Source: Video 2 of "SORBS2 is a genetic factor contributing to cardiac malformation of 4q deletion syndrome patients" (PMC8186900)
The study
The authors ask whether SORBS2, a gene in the chromosome 4q interval lost in some congenital heart disease patients, has a role in heart development. They use human embryonic stem cells (H1 line) differentiated into cardiomyocytes in culture, knockout mice and patient sequencing.

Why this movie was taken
It shows a live culture at differentiation day 20 carrying SORBS2 shRNA-1, which lowers SORBS2 expression to about 40% of the wild-type level. Companion movies show control cells and a second shRNA. Single panel, red fluorescence. The paper does not state what the red is; it is probably the Cherry reporter of the lentiviral shRNA vector, which would mark cells carrying the construct and not a sarcomere or calcium signal. The dark rounded areas are not identified in the paper. The printed clock runs from 13.333 to 16.370 s, so frames are roughly 0.03 s apart. Scale bar 100 µm.

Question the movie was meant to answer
Does the cell layer move over these few seconds, and if so where, how much and with what rhythm?

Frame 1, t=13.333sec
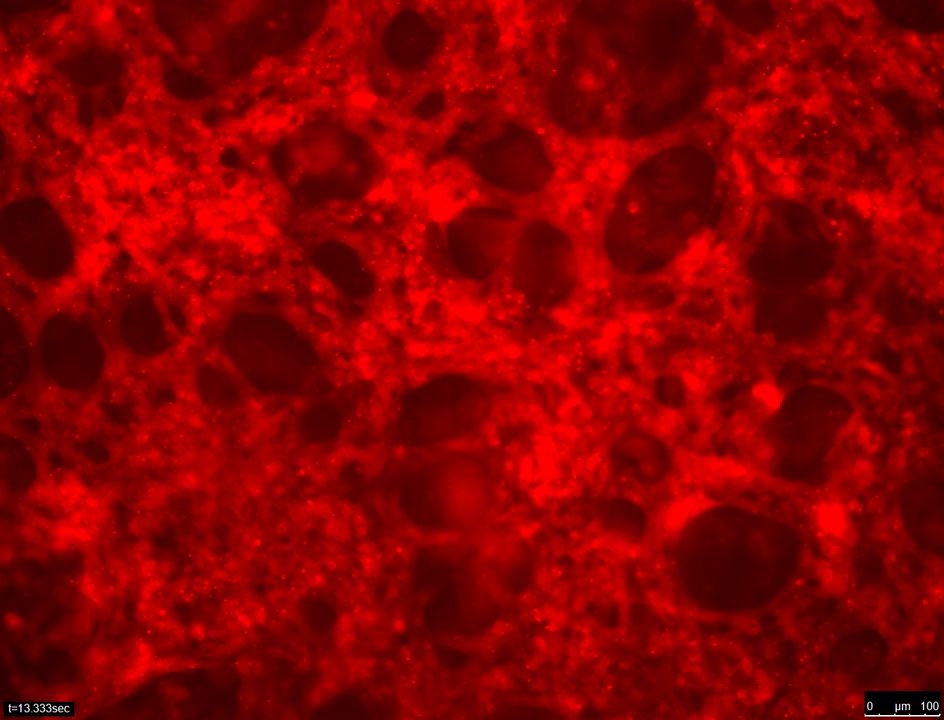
Human embryonic stem cells that have spent 20 days differentiating toward heart muscle form this culture, a dense, probably multilayered sheet carrying an shRNA that cuts SORBS2 to about 40% of normal. In such cultures, spontaneously active cardiomyocytes typically depolarise, gap junctions pass the excitation to their neighbours, and calcium entry and release drive the sarcomeres to shorten. Adhesions then transmit that pull, so even non-muscle cells in the sheet can be dragged along. SORBS2 is known from other work as an adaptor protein at Z-discs and intercalated discs, so its loss could weaken force transmission, or reduce how many cardiomyocytes form in the first place. Movement over the next three seconds tests whether this sheet still contracts.

Signal, probably the Cherry reporter, fills most of the cell layer, suggesting widespread construct uptake; its patchiness could reflect unequal expression or sheet thickness, and does not identify cardiomyocytes. Rounded dim areas, from a few tens of micrometres to over 150 µm across, interrupt the network. They may be gaps, fluid-filled cavities or unlabelled cells, and the faint signal within several suggests out-of-focus cells above or below. One frame cannot show whether the sheet is relaxed or contracted, but cavity rims and bright cell clusters will act as natural markers of any pull.

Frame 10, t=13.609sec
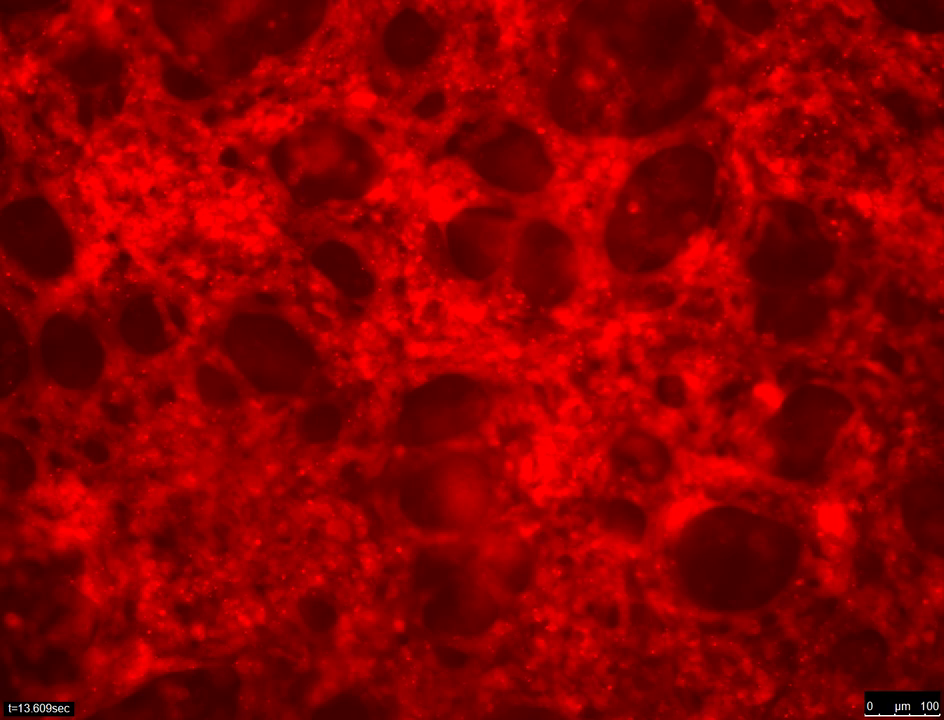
Most of the sheet is close to mechanical rest over this 0.28 s, but tissue at the edge of the field beyond the mid-sized dim area is still recoiling or creeping. It drifts outward by about 1 to 2 µm, and cells around the upper oval move by just under 1 µm, while the typical cell elsewhere shifts by only about 0.3 µm. Late elastic recoil after a contraction that ended before the movie began would look like this, with the stretched neighbours lengthening last. Slow creep would also fit, since only one interval has been sampled.

No new shortening is visible, so this may be a diastolic pause. Single cardiomyocytes from human embryonic stem cells beat about once a second, each beat lasting roughly 0.2 s at half height (PMC3356329), which leaves a long rest between beats. A sheet with few cardiomyocytes would also look quiet, since the probable Cherry reporter shows neither voltage nor calcium. The printed clock advances in a single step here, so distinct images may be about 0.28 s apart and a very brief twitch could be missed.

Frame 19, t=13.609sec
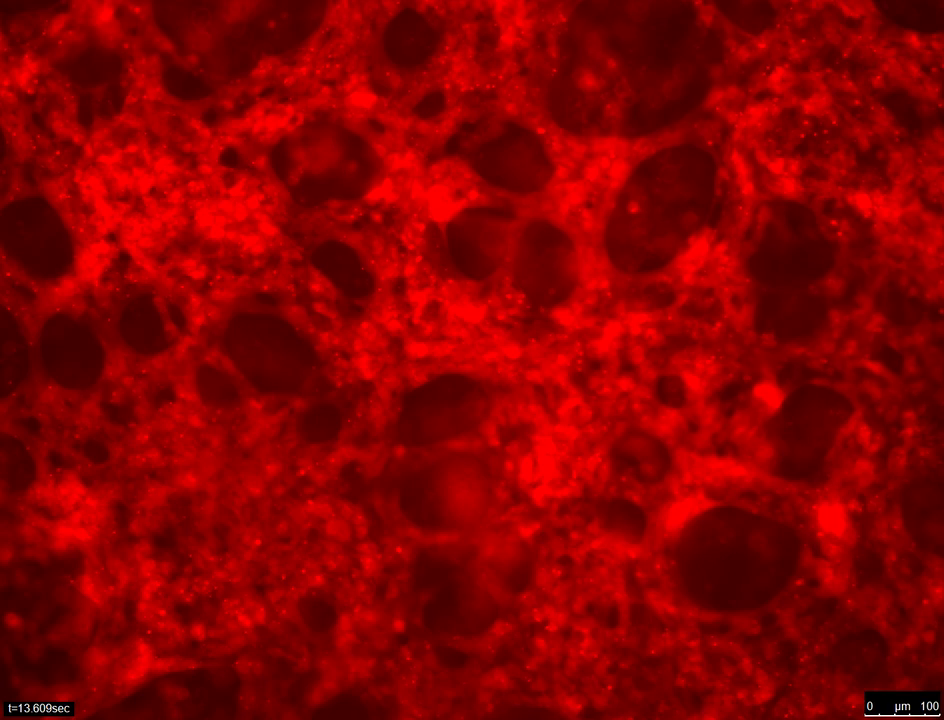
The sheet gives no new sign of contraction or rest here. The clock stays at 13.609 s and every cell cluster and cavity rim is unchanged, so this is almost certainly one exposure shown repeatedly. The stillness cannot be counted as a longer diastolic pause, nor as evidence that the SORBS2-depleted cells fail to beat.

The repeat supports the earlier suspicion that the culture is really sampled about every 0.28 s, not every 0.03 s. In other stem-cell-derived cardiomyocyte cultures, shortening and relaxation together usually take a few tenths of a second. A beat should therefore displace the cavity rims in perhaps one or two distinct images, but its peak could be missed and its speed could not be measured reliably. Whether the slight outward drift at the field's edge is the tail of a beat or slow creep depends on the next new exposures.

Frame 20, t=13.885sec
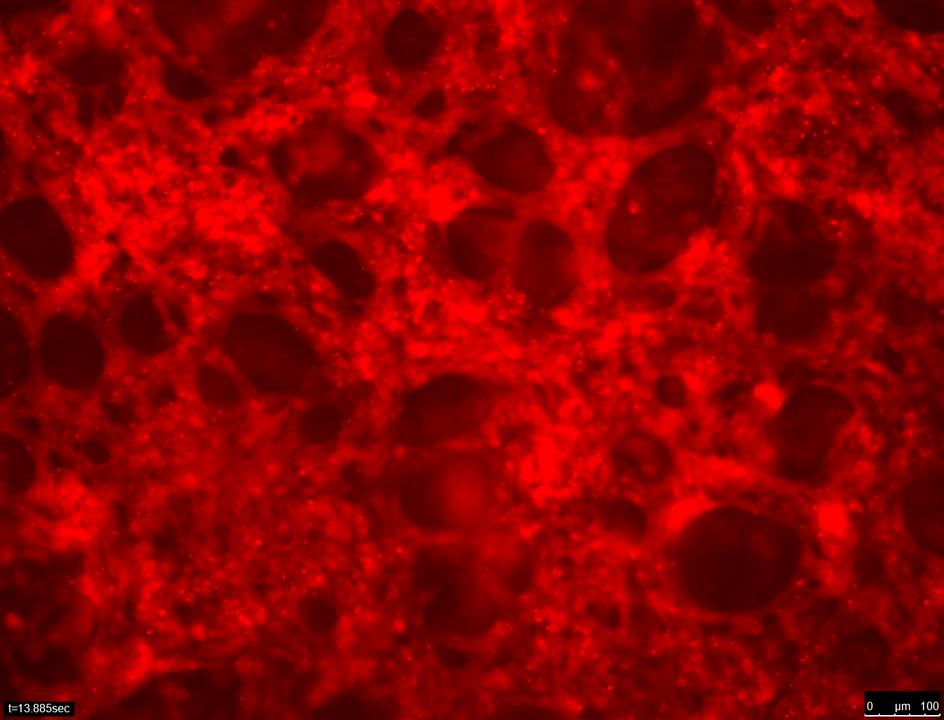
The SORBS2-depleted sheet makes a small movement, strongest around the large oval dim area and the field's edge beside it, without a clear inward contraction. Cells there, including the two brightest clusters, shift by about 1 µm away from the centre of the culture, much less than a cell width. The oval keeps its area to within about 1%, so its rim is carried along and not squeezed. Tissue elsewhere moves by about 0.4 µm or less, and the bright tissue at the opposite upper corner hardly at all, which argues against a stage shift.

This could be tissue drawn toward cardiomyocytes that have begun to shorten beyond the edge of the field, or a last elastic overshoot after the drift seen in the previous interval. Weak force transmission or few cardiomyocytes would both keep it this small, and the reporter cannot separate them. A repeat of the same shift before a later contraction would favour early activation; a slow continuing shift would favour creep. The new clock step, again 0.276 s, supports the slow sampling inferred earlier.

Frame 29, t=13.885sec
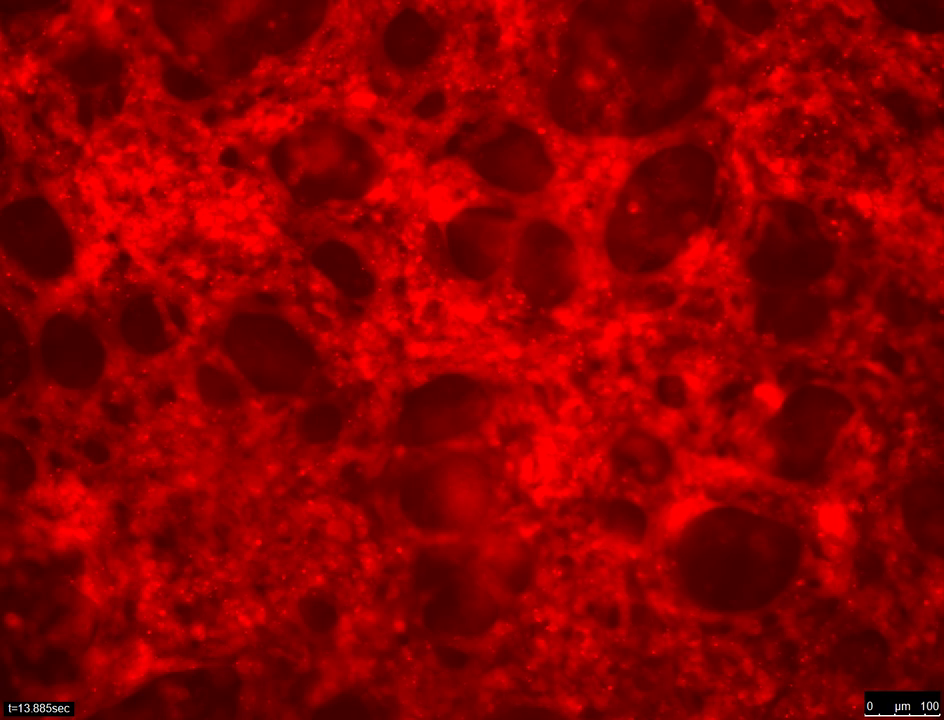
The SORBS2-depleted sheet shows nothing new: the clock holds at 13.885 s, and every cavity rim and cell cluster keeps its position, so this is almost certainly the same exposure repeated. The cells around the large oval stay in their slightly displaced position only because no new moment was sampled. That should not be read as a sustained contraction, nor as a failure to relax.

The possible weak, local pull therefore remains untested. If a few cardiomyocytes did shorten there, calcium reuptake and elastic recoil of the stretched neighbours would be expected to bring the oval back within one or two new exposures, judging from the twitch durations known in other stem-cell-derived cardiomyocyte cultures. If the oval stays shifted or keeps moving the same way, slow drift or tissue creep becomes the likelier explanation.

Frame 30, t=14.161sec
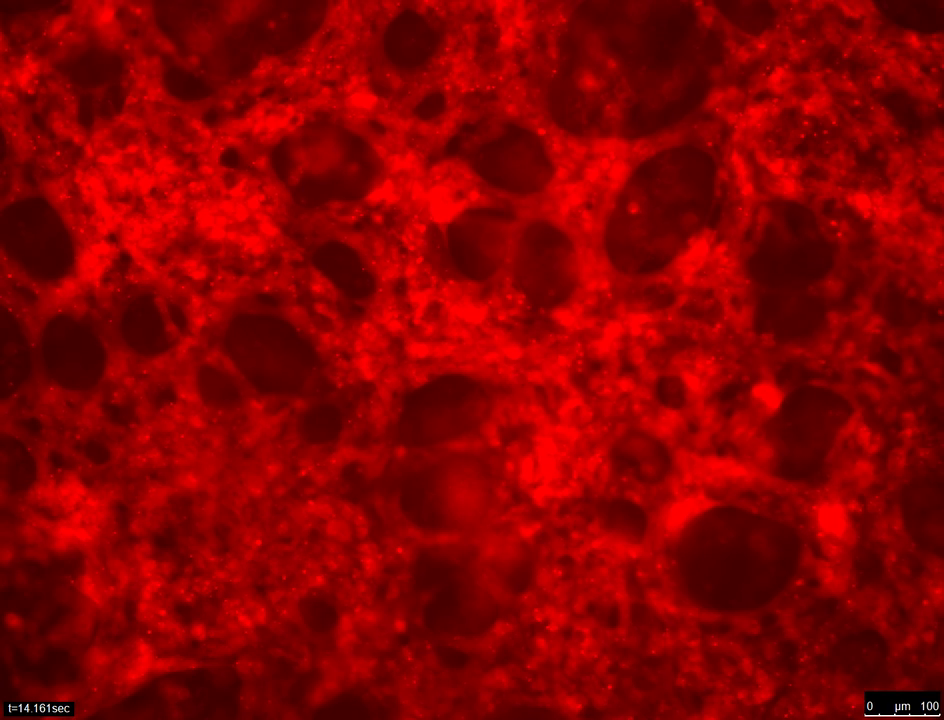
The SORBS2-depleted sheet now moves as a whole, most likely in a weak, coordinated contraction. Tissue at the field's edge beyond the mid-sized dim area, with the bright cluster beside that area, is drawn inward by about 2 to 3 µm, while the cavities at the opposite edge move about 2 µm the other way, also inward. The central cell band shifts by more than 1 µm and the typical cell by about 0.9 µm. Only the tissue at the far upper edge stays nearly still. Opposite sides converging cannot come from the stage, which would carry everything the same way.

Cardiomyocytes shortening across much of the field and pulling on attached neighbours would produce this. The pull is weak: between the centre and the moving edge the tissue shortens by only about 1%, and the large cavities keep their areas to within about 2%, so their rims are mostly carried along. Few cardiomyocytes, weak shortening or poor force transmission could each limit it. A rapid return in the next new exposure would confirm a twitch.

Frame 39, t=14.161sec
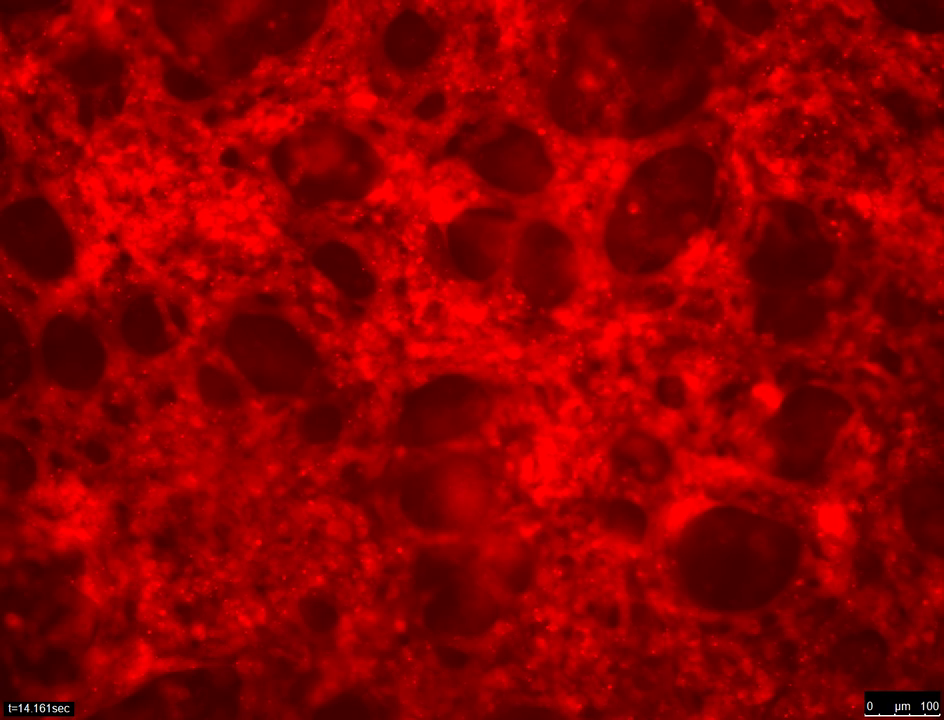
The SORBS2-depleted sheet reveals no new behaviour here: the clock holds at 14.161 s, and the bright cell cluster, the neighbouring rims and the punctate cells keep their positions, so this is almost certainly the same exposure repeated. The drawn-in tissue at both edges therefore cannot be read as a held contraction or as slow relaxation.

The convergence just seen rests on a single sampled moment, which may lie before, at or after the peak of shortening. The true peak displacement could therefore be larger than the 2 to 3 µm reached at the edges. If cardiomyocytes shortened, their calcium should be cleared and the stretched neighbours should recoil within one or two new exposures, moving both edges outward again. Tissue that stays converged would suggest sustained tension or creep instead.

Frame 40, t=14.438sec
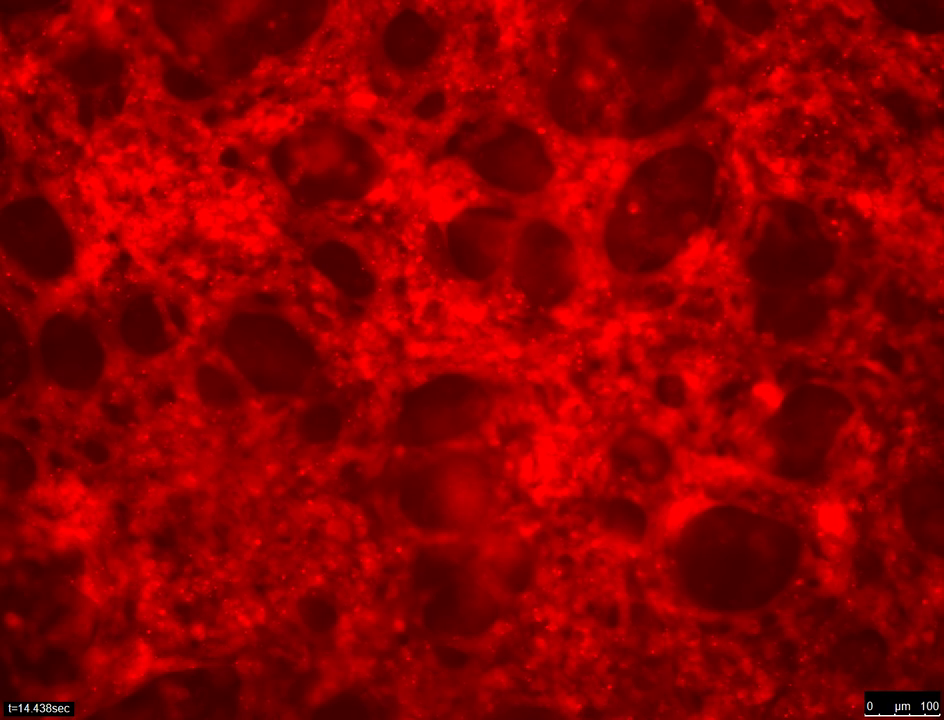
The SORBS2-depleted sheet relaxes. Within one exposure the tissue at the field's edge beyond the mid-sized dim area moves back by nearly 3 µm, the cavities at the opposite edge move back by about 1.5 µm, and the typical cell by about 1 µm. Both sides now travel outward, the reverse of the convergence just before, and most cells lie close to where they were at 13.609 s. The bright cluster beside the mid-sized area also returns, by just over 1 µm.

Inward movement followed by recoil within 0.55 s is what a cardiomyocyte twitch does: calcium is pumped away, sarcomeres release and the stretched neighbours spring back. Creep would not reverse so quickly. In other work, single cardiomyocytes from human embryonic stem cells contract for about 0.2 s at half height (PMC3356329), which fits a beat caught in a single exposure.

The knockdown sheet therefore still beats, with small displacements. Few cardiomyocytes or weak force transmission could both limit the amplitude.

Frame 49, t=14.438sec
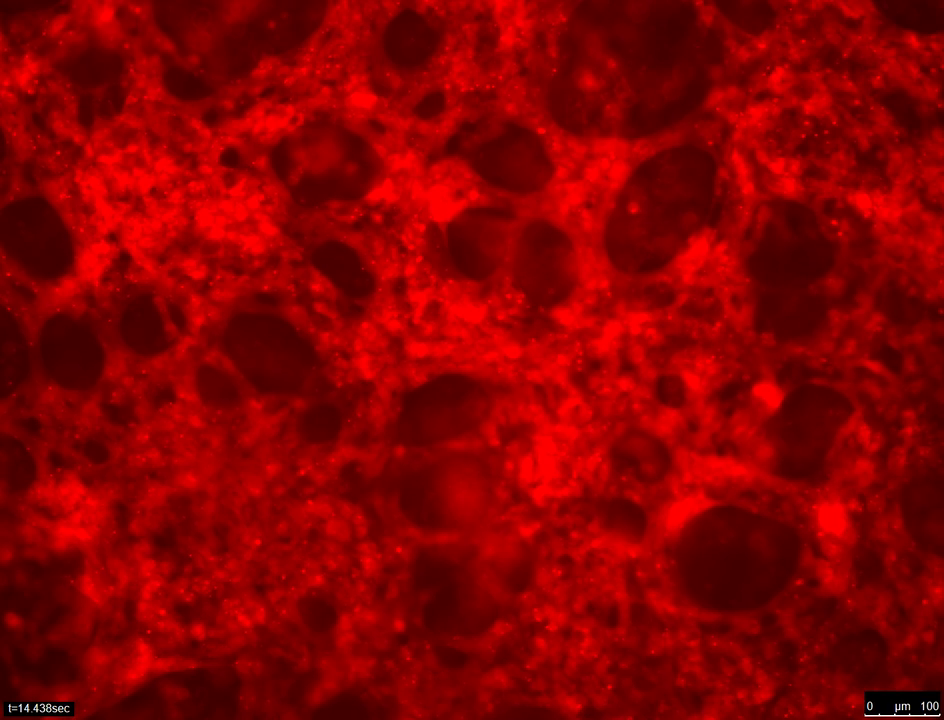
The SORBS2-depleted sheet shows no new behaviour, because the clock holds at 14.438 s. The bright cell clusters, the rim of the large oval beside them and the punctate cells all keep their positions and outlines. This is almost certainly the same exposure repeated, so it does not lengthen the rest that follows the beat at 14.161 s.

One twitch shows that cardiomyocytes here shorten and pull on their neighbours, but gives no rhythm. At 0.276 s per exposure, about seven new moments remain before the clock ends at 16.370 s. If the cells beat about once a second, as embryonic-stem-cell-derived cardiomyocytes often do, at least one further contraction should be caught: both edges should move inward together, then return. If nothing follows, the beat was isolated or the rhythm is slow.

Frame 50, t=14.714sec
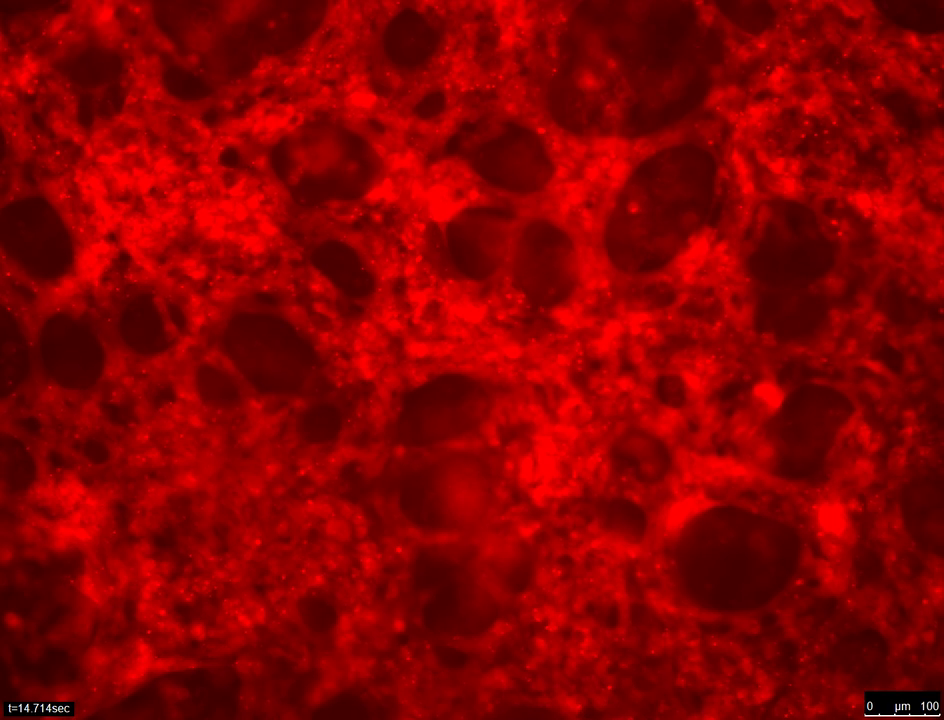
The SORBS2-depleted sheet settles into diastole. The typical cell moves by only about 0.3 µm, and the last visible recoil, about 1 µm, is at the field's edge beyond the mid-sized dim area, the same place that was pulled furthest. Around it, the bright spot inside the upper oval, that oval's rim, the paired dim areas and the rows of punctate cells keep their spacing. Tissue that carries the largest stretch, or cells that relax last, would be expected to finish returning there.

The same edge was drifting outward between 13.333 and 13.609 s. That now looks like the tail of an earlier beat that peaked shortly before the movie began. If so, beats would come roughly once a second and the next would be due in about half a second. This is a guess from one complete twitch and one apparent tail.

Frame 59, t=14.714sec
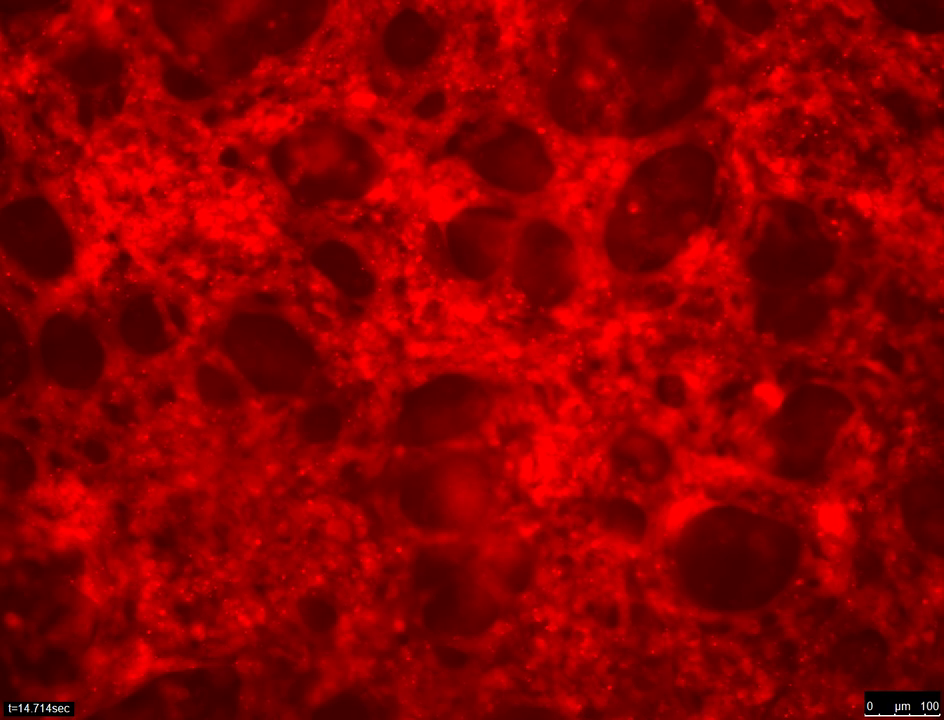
The SORBS2-depleted sheet shows nothing new. The clock holds at 14.714 s, and the cavity rims, the thin cell bridges between them and the punctate cells all keep their positions, so this is almost certainly the same exposure repeated. The count stays at six sampled moments over 1.38 s, and the resting position cannot be read as a longer diastole.

The slow sampling limits what rhythm can be read. A beat faster than about 1.8 per second, half the sampling rate, would appear at a falsely slow pace. Cardiomyocytes derived from human embryonic stem cells usually beat near once a second in other work (PMC3356329), so a slow rhythm with one contraction so far remains the simplest reading. About six new moments are left to catch another.

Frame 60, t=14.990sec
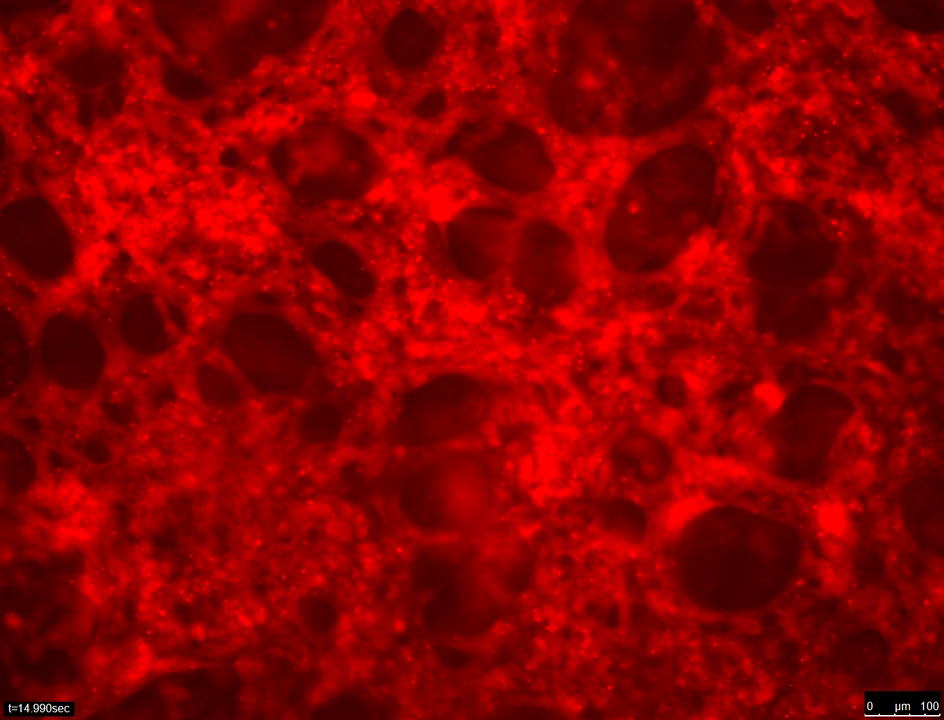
The SORBS2-depleted sheet remains near rest, but a small shift precedes whatever comes next. The typical cell moves by about 0.3 µm. Around the large oval, its flanking bright clusters and the nearby edge of the field, cells shift by about 0.5 to 1 µm away from the centre. The cell band between the large oval and the mid-sized dim area keeps its width, so nothing there is visibly squeezed.

The same outward shift, somewhat larger, appeared at 13.885 s, one exposure before the sheet contracted. Its repeat makes creep less likely. It could mark cardiomyocytes beyond the edge of the field shortening slightly earlier and drawing this tissue toward them, as expected if excitation enters from that side. Slow filling out of the tissue late in diastole would look similar, and the sampling is too coarse to follow a wave. Early activation predicts a contraction about now.

